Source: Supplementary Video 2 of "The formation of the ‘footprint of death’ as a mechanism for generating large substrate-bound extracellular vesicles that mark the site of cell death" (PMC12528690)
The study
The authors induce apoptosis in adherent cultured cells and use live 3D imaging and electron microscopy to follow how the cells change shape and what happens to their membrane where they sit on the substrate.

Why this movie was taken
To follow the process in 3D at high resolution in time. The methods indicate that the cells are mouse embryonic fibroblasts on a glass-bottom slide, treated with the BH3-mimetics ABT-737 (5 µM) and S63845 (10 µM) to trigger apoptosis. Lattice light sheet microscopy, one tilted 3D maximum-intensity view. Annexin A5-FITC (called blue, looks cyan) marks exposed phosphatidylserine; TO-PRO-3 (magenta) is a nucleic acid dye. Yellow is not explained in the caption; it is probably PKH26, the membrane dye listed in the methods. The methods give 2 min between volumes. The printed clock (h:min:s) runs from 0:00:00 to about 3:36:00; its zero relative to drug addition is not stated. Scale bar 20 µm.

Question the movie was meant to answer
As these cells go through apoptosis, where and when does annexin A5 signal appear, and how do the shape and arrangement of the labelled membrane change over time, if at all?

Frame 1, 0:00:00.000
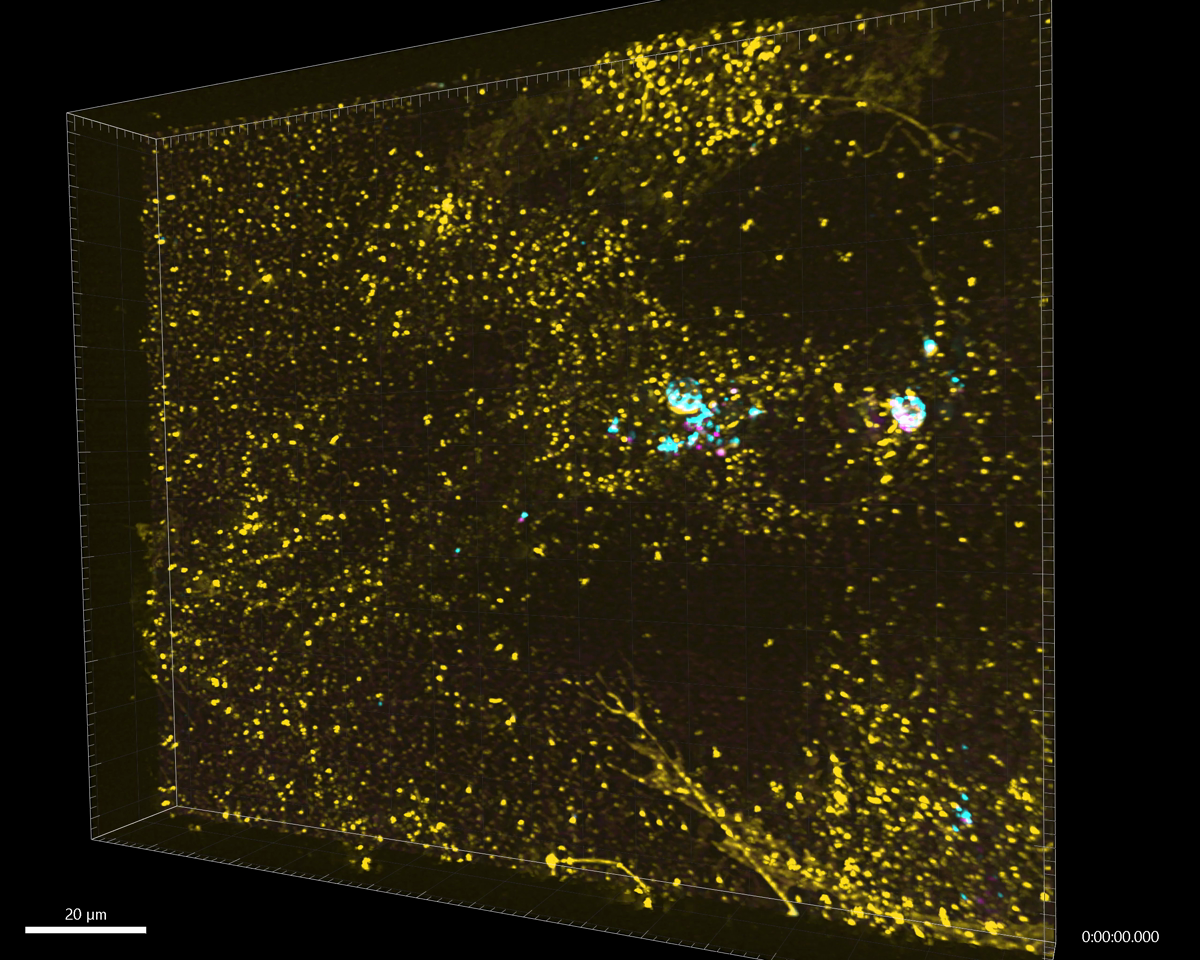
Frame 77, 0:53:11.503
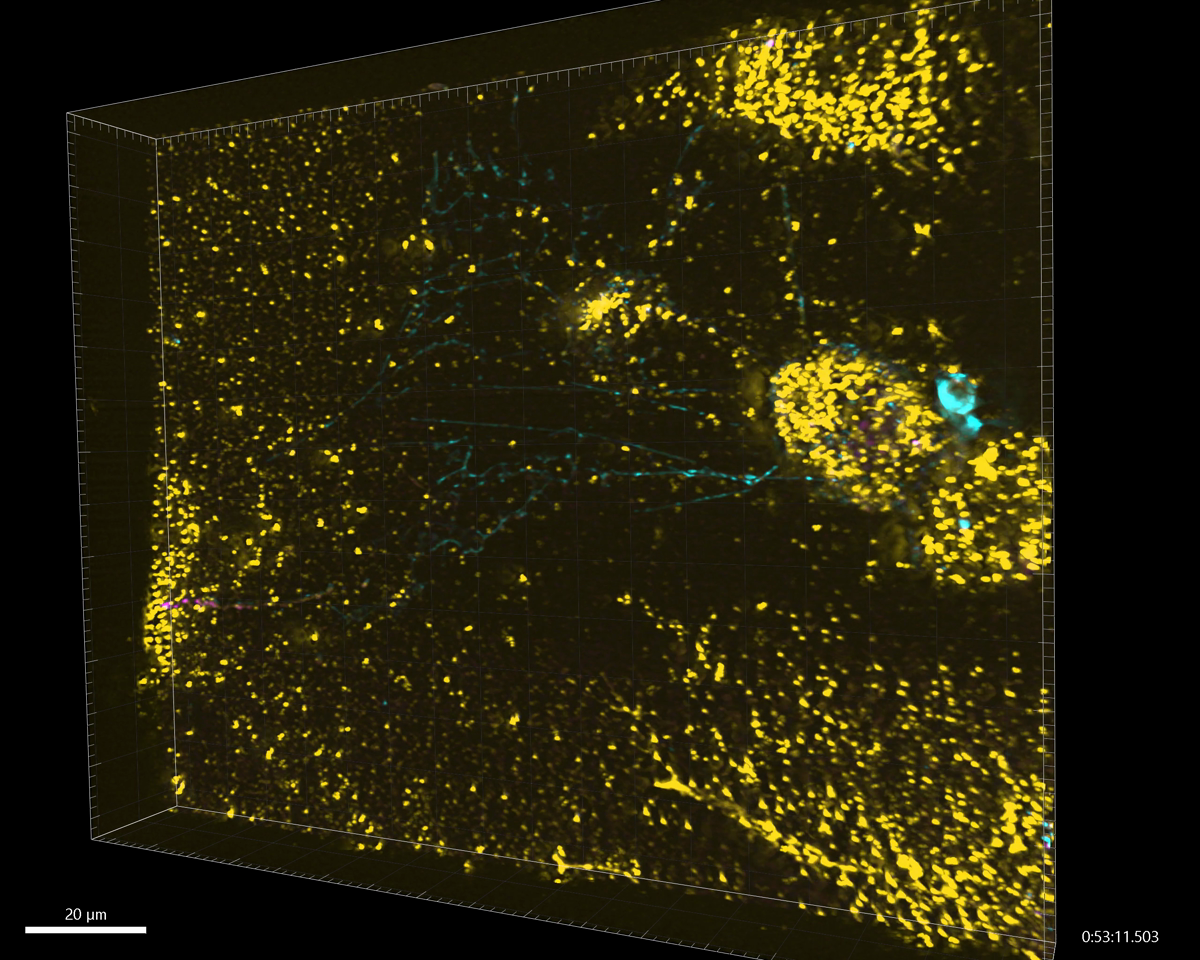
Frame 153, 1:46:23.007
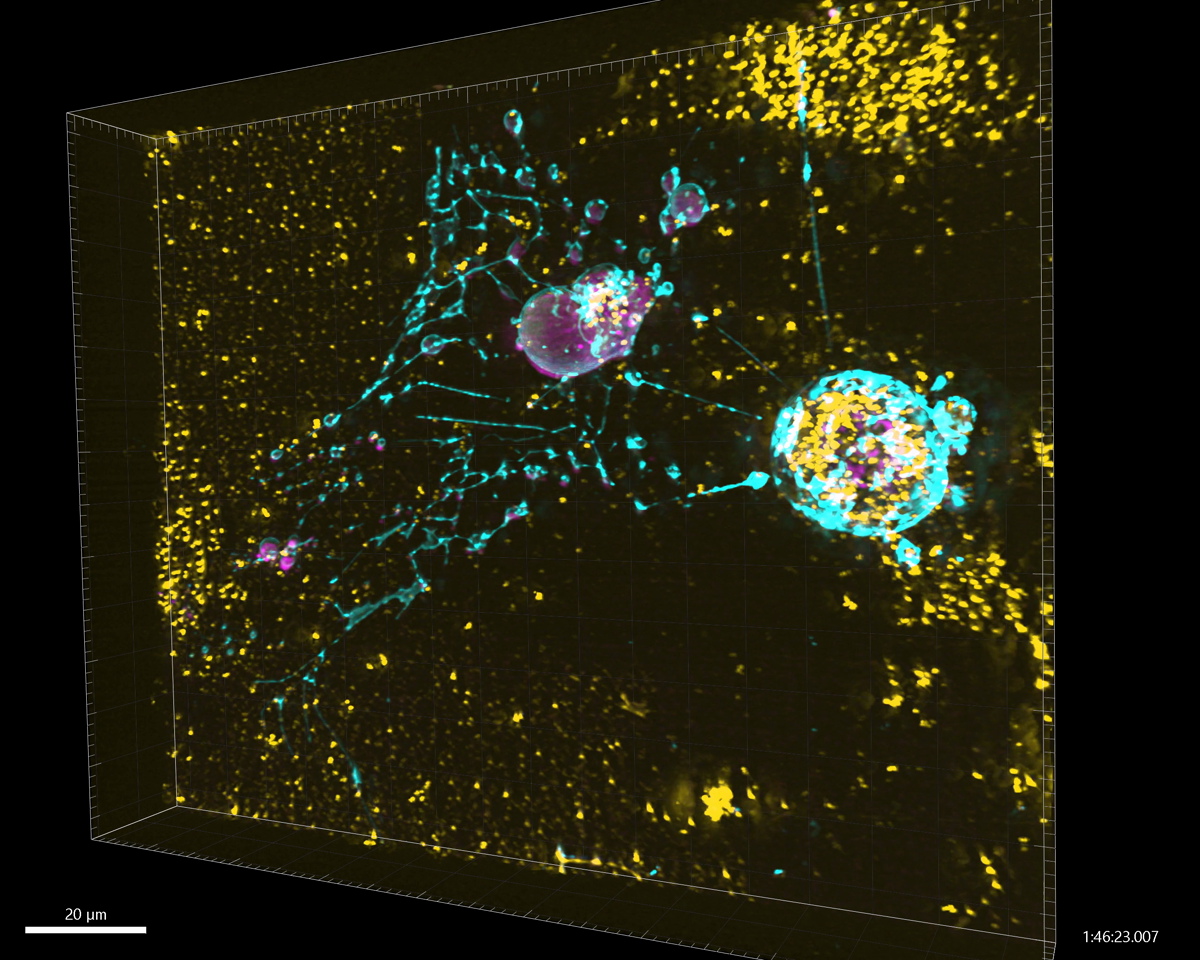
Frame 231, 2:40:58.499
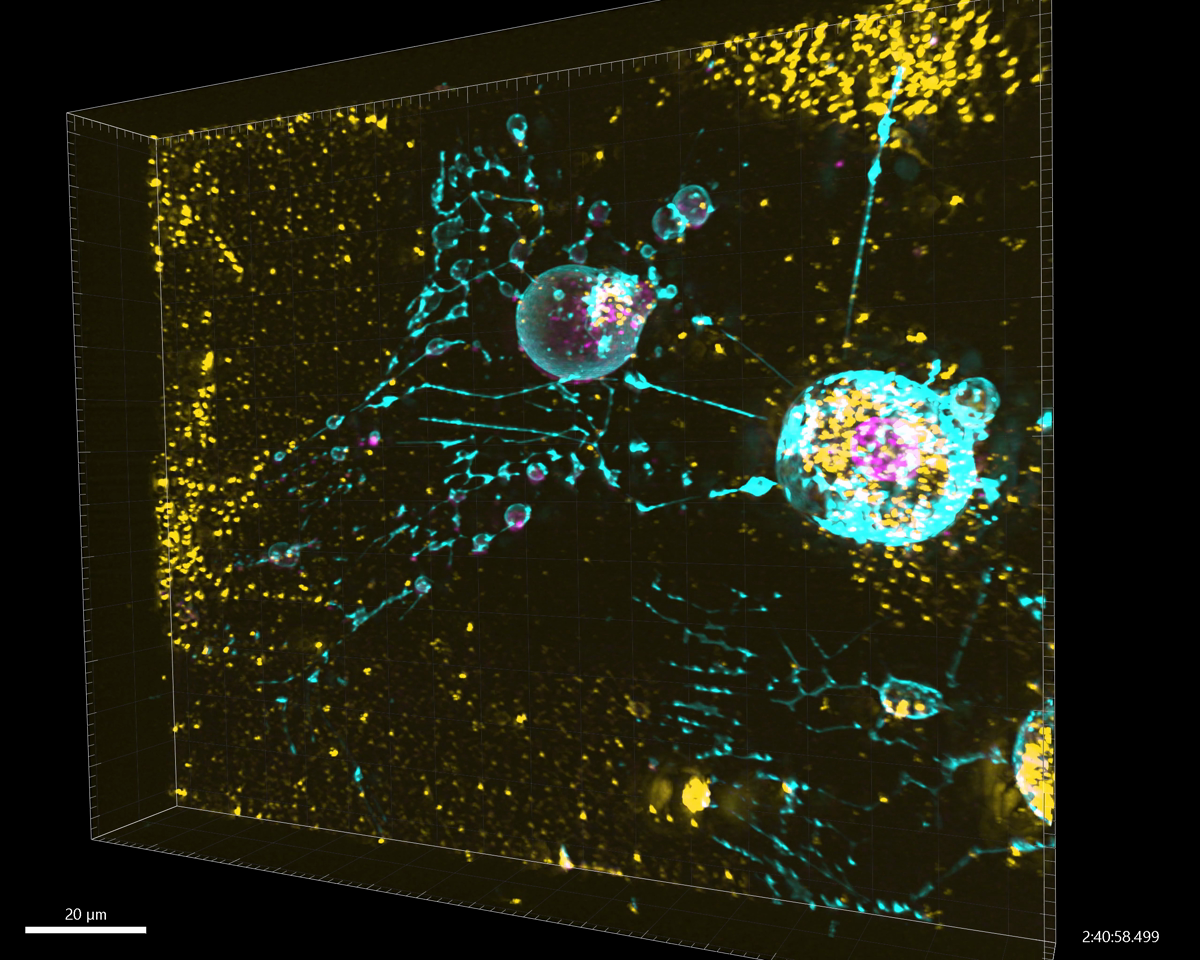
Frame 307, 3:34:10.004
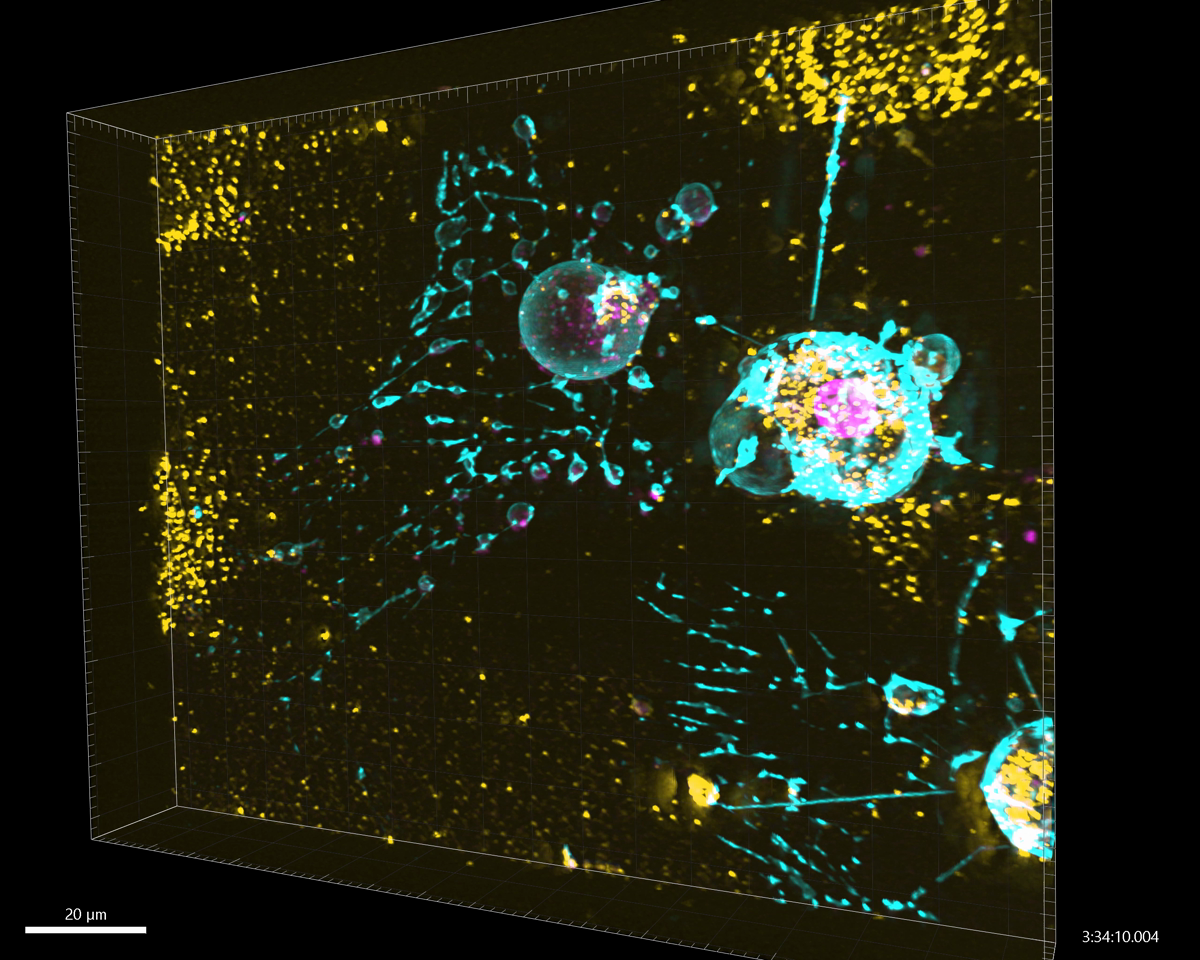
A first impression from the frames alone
Annexin A5 becomes detectable on abandoned strands before the rim of the body that made them. Seen: strands carry annexin A5 from about 0:48-0:53, while the body has at most a faint rim until about 1:02-1:19. Inference: scrambling may start in, or be favoured by, the adherent membrane, or flippase recovery may fail first in thin tubes cut off from ATP supply. A simpler explanation remains: thin tubes on glass have a high ratio of membrane to volume and are easy to detect, and the body may begin at the same time below threshold. If the order is real, the footprint would be the earliest phosphatidylserine platform of the dying cell.

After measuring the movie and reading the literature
Death signal on cell footprints leads only slightly
In the one dying fibroblast where both could be timed, the "eat-me" lipid becomes detectable on the abandoned strands and on the rounded body within about zero to four minutes of each other, not the fifteen or so the first reader saw, although one of four cells in another movie of the paper shows its outer strands ahead of its body.

A dying fibroblast rounds up and leaves strands on the glass. The first reader saw annexin A5 on the strands at about 0:48-0:53 and on the body only from 1:02-1:19, and suggested that the footprint exposes phosphatidylserine first. The decisive test, annexin per unit membrane, cannot be run here: the membrane dye is punctate and missing from the strands. What follows is detection time in one cell.

The strand signal is real. It leaves a flat baseline at about frame 64-67 (0:44-0:46), while a living neighbour stays low. The late body is not supported. The body is packed with yellow puncta that hide faint cyan in the merge; in blue alone a rim is visible by about frame 70-76. After unmixing, strand and rim 90th percentiles climb together: 8.8 and 6.4 at frame 67, 27.1 and 17.6 at 73, 62.5 and 61.8 at 82. The upper rim is level with or ahead of the strands at frame 70 (0.34 against 0.20 of sites). This is a strand lead of 0-4 min, which tube geometry alone could give (inference).

Some measures go the other way. The rim median lags by 6-10 min and local contrast by about 4 min. The fragment left by this cell starts later than its strands, whereas the fragment of a second fibroblast starts with or before its strands; that cell's body was out of view.

Video 1, sampled every 20 min, gives one clear strands-first case in four A431 cell regions. At 2:20 the upper cell has annexin on distal strands, none on proximal fibres that still carry PKH26, and almost none on most of its body; all are positive by 2:40. Two other cells show body and strands in the same interval, and one shows a body patch first, though dye saturation makes that patch unsure. Videos 3 and 4 start too late.

The source paper pictures strands-first in Fig. 1a and Supplementary Fig. 1b, does not discuss it in the passages read, and draws exposure as one step in Fig. 2h. Figs 3, 5 and most supplementary pages were not opened. PMC8448818 reports compartment-dependent exposure in axons; I found no timing study of apoptotic footprints.

My conclusion: in this one fibroblast exposure is nearly simultaneous and the large lag is a display effect. A distal-first order in some A431 cells stays open, with its cause untested. Fast imaging with a uniform membrane marker in many cells would decide it.

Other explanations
1) True footprint-first exposure. For: Video 1 upper A431 cell at 2:20 has A5 excess/PKH26 of 2.5-2.6 on the distal fan, about 0 on proximal fibres that still carry PKH26 (R 71-84), and body-box median -4 (E90 33; up to 67 at the front edge), rising to 129 at 2:40; Supplementary Fig. 1b, A5 on strands at 100 min with a dim body that is bright by 180 min in the same lower plane. Against: Video 1 right cell, body and fan together at 1:40 (E90 84 v 159); bottom cell, both at 2:00 (125 v 114); left cell, body patch first at 1:40 (E90 53 v about 0, though saturated PKH26 makes this patch unsure). PKH26 also marks internal membrane. About 20% for the MEF, about 40% for that one A431 cell.
2) Distal-to-proximal order within the footprint only. For: 1 MEF, 1 A431 cell. Against: brightness confounded and uncovering uncontrolled. About 35%, compatible with the best reading.
3) Annexin binding altered by membrane voltage rather than PS amount: PMC2653547 abstract reports more annexin binding on depolarisation. Untested; about 10%.
4) No strand signal at all: excluded by flat pre-event baseline and living-cell control.

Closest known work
Nearest: PMC12528690 (source; passages and Figs 1, 2, 4, Supp. Fig. 1 opened). Same cells and dyes; pictures strands-first in A431 without timing it. Left as new: only the timing, and the distal-first pattern in 1 A431 cell and, weakly, 1 MEF.
PMC8448818 (passages opened): ionophore-induced PS exposure in retinal ganglion cells differs by soma, axon and terminal; states earlier work found PS spreading both ways from an axon injury. Same: compartment-dependent PS in thin processes. Differs: neurons, no apoptotic footprint; soma is higher than axon at baseline.
PMC2653547 (opened, find terms gave no match; abstract only): voltage alters annexin V binding; probe caveat.
Abstract only: PMC6214901, PS on degenerating axons separable from degeneration; PMC12592367, Xkr8 plus flippase inactivation; PMC11473597, migrasomes on retraction fibres.
No hit in checks reported PS order between apoptotic strands and body.

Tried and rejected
Rim median/mean as the main body measure: it gives a larger lag, but the ring includes non-membrane and yellow-masked pixels; reported above as counter-evidence. Automatic 5-SD onsets for the rim: baseline contaminated by cyan debris before frame 36, so invalid. First distance map gave no output, rerun as a check. PKH26 normalisation in the main movie: not possible. Videos 3 and 4: footprint already A5-positive at first frame.

